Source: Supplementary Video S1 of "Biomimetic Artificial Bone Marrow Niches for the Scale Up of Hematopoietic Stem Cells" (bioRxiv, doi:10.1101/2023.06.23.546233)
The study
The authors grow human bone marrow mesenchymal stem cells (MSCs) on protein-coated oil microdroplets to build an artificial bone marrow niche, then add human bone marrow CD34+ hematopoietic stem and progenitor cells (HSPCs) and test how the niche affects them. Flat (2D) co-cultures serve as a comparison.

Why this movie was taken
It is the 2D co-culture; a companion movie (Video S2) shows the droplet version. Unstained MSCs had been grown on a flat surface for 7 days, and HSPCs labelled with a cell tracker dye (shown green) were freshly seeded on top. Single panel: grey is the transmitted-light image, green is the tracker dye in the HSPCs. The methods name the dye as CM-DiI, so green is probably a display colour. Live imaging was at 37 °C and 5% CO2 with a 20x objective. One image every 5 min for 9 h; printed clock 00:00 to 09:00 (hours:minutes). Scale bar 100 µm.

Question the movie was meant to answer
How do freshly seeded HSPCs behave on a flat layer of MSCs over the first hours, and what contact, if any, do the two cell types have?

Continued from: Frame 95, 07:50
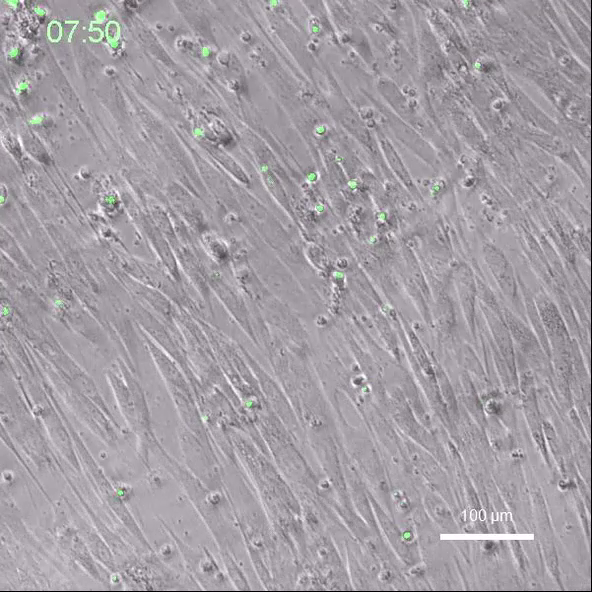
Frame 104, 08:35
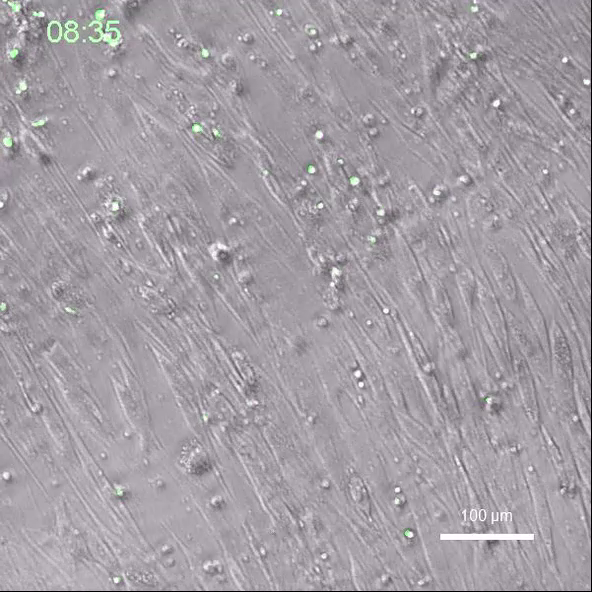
The HSPCs are in another held phase, and most of the change is now in granular bodies on or within the MSC sheet. Nearly all central labelled HSPCs shift under about 8 µm in 45 minutes, including those where the mobile cell stopped. The HSPC creeping near the left edge adds a further 10–15 µm by 08:20, then holds too, so grip again outweighs propulsion.

A coarse granular body about 35–45 µm across appears left of and below the central group at 08:20, where the sharp plane showed nothing five minutes earlier. It arrives as a loose oval ring of granules, then tightens into a dense ball by 08:30. Its sudden appearance favours a settled clump or large dying cell landing on the sheet over an MSC rounding up in place. To the upper right, MSC material darkens and becomes granular, possibly by local retraction, so the sheet is not wholly static.

By 08:20 a granular chain spans about 35 µm between the HSPC right of the central group and an unlabelled body. It could be debris or a remnant of a retracting cell; a functional bridge is not shown. The focus shift at 08:35 masks tracker in several cells, so this is not dye loss.

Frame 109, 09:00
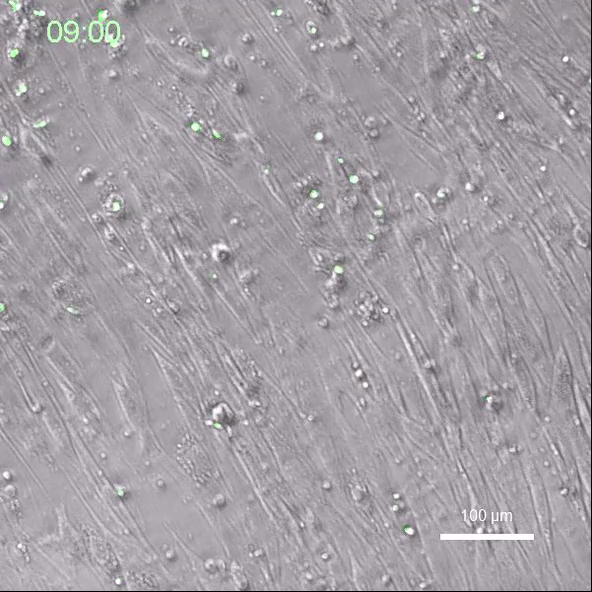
Nine hours after seeding, the HSPCs still alternate between holding and short bouts of movement. One central labelled HSPC creeps about 27 µm, covering roughly 12 µm by 08:40 and stopping by 08:50 close to another labelled cell, while its neighbours stay put. Local release and renewed grip still fits best, but the cell remains round and rolling is not excluded.

Left of and below the central group, a refractile body appears by 08:40 against a small labelled spot that has held there since early in the movie. The tracker-labelled material then shifts about 10 µm around its edge by 08:55. They stay close for at least 20 minutes, though adhesion is unproven. An unlabelled, bleb-like cluster about 38 µm across appears just below the central group between 08:50 and 08:55, where almost nothing was visible before, so a settling clump is more likely than a cell breaking up in place.

The coarse granular body loosens again into a flat ring of granules by 08:45; no division into two cells is seen.

The MSC sheet remains aligned and largely continuous. The movie supports mostly held HSPCs with intermittent, individual motility, but does not resolve stable HSPC–MSC bonds or passage beneath the stroma.

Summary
The MSCs form an aligned stromal sheet on which sparse HSPCs settle, hold and occasionally move. After small early shifts, most labelled HSPCs were held by 01:30. Some barely moved afterwards: one near the upper middle ended about 20 µm from its 00:00 position, and one just below it within about 10 µm. A minority moved in bouts. One left the central group after 02:00 and travelled over 200 µm along the MSC axis by about 03:30, with pauses, then nearly stopped. Another ran obliquely from about 06:50 at up to 6–7 µm/min and was held again by 07:40. Cells moving in opposite directions past fixed neighbours argue against one current. MSCs near the HSPCs slide only a few micrometres per half hour along their own length, too little to carry the long runs but enough to contribute to slow creep. Probably integrin grip competes with amoeboid propulsion, but no molecule is labelled and rolling remains possible. Granular, partly labelled clumps kept arriving from about 03:30, at the upper left by 04:25 and 05:30–05:40 and elsewhere until 08:55. The MSCs stayed aligned and largely continuous, though one near the left edge abruptly retracted at 06:35–06:40.

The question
The movie answers this partly. Labelled HSPCs mostly stay in place over the MSCs, with individual bouts of movement, often along the MSC axis (02:10–03:10) but sometimes oblique to it (06:50–07:20). The nearly unchanged positions of several cells at 02:35, 04:45, 07:05 and 09:00 fit sustained attachment better than loose resting. HSPCs overlie or lie against MSCs throughout, so contact is likely, but the movie cannot separate bonding to MSCs, bonding to matrix and simple overlap. No labelled HSPC clearly flattens, polarises lastingly or passes beneath the sheet. In other HSPC–MSC co-cultures many cells also stay round and still, whereas migrating ones elongate with a front protrusion and sometimes a uropod [PMC4620509]. Round runners here are therefore only probable crawlers. Changing focus, variable dye visibility, late-settling clumps and the absence of an MSC-free control limit the answer.

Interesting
First, near-stationary and running HSPCs coexist. They could be different progenitor subsets, or one population switching adhesion state. Coexistence is fairly certain; its cause is unknown. Sorted subsets could be tracked with CXCR4 or VLA-4 blocked.

Second, runs often follow the MSC axis in either direction, suggesting contact guidance by aligned cells or matrix without directional attraction. I am moderately confident, given the oblique runs, possible rolling and slow MSC gliding. Aligned and disordered MSC sheets, decellularised matrix and controlled flow would separate these explanations.

Third, tracker signal lies on or beside granular bodies, as in the central group from 06:35, in a separate clump below it at 07:05, and on the retracted MSC from 06:50. This could be HSPC adhesion, settled clumps of dying cells, or uptake or dye transfer by MSCs. The association is visible; its meaning is uncertain. Labelling MSC membranes, a death marker and human CD45, with confocal z-stacks and a dye-only control, would test it.

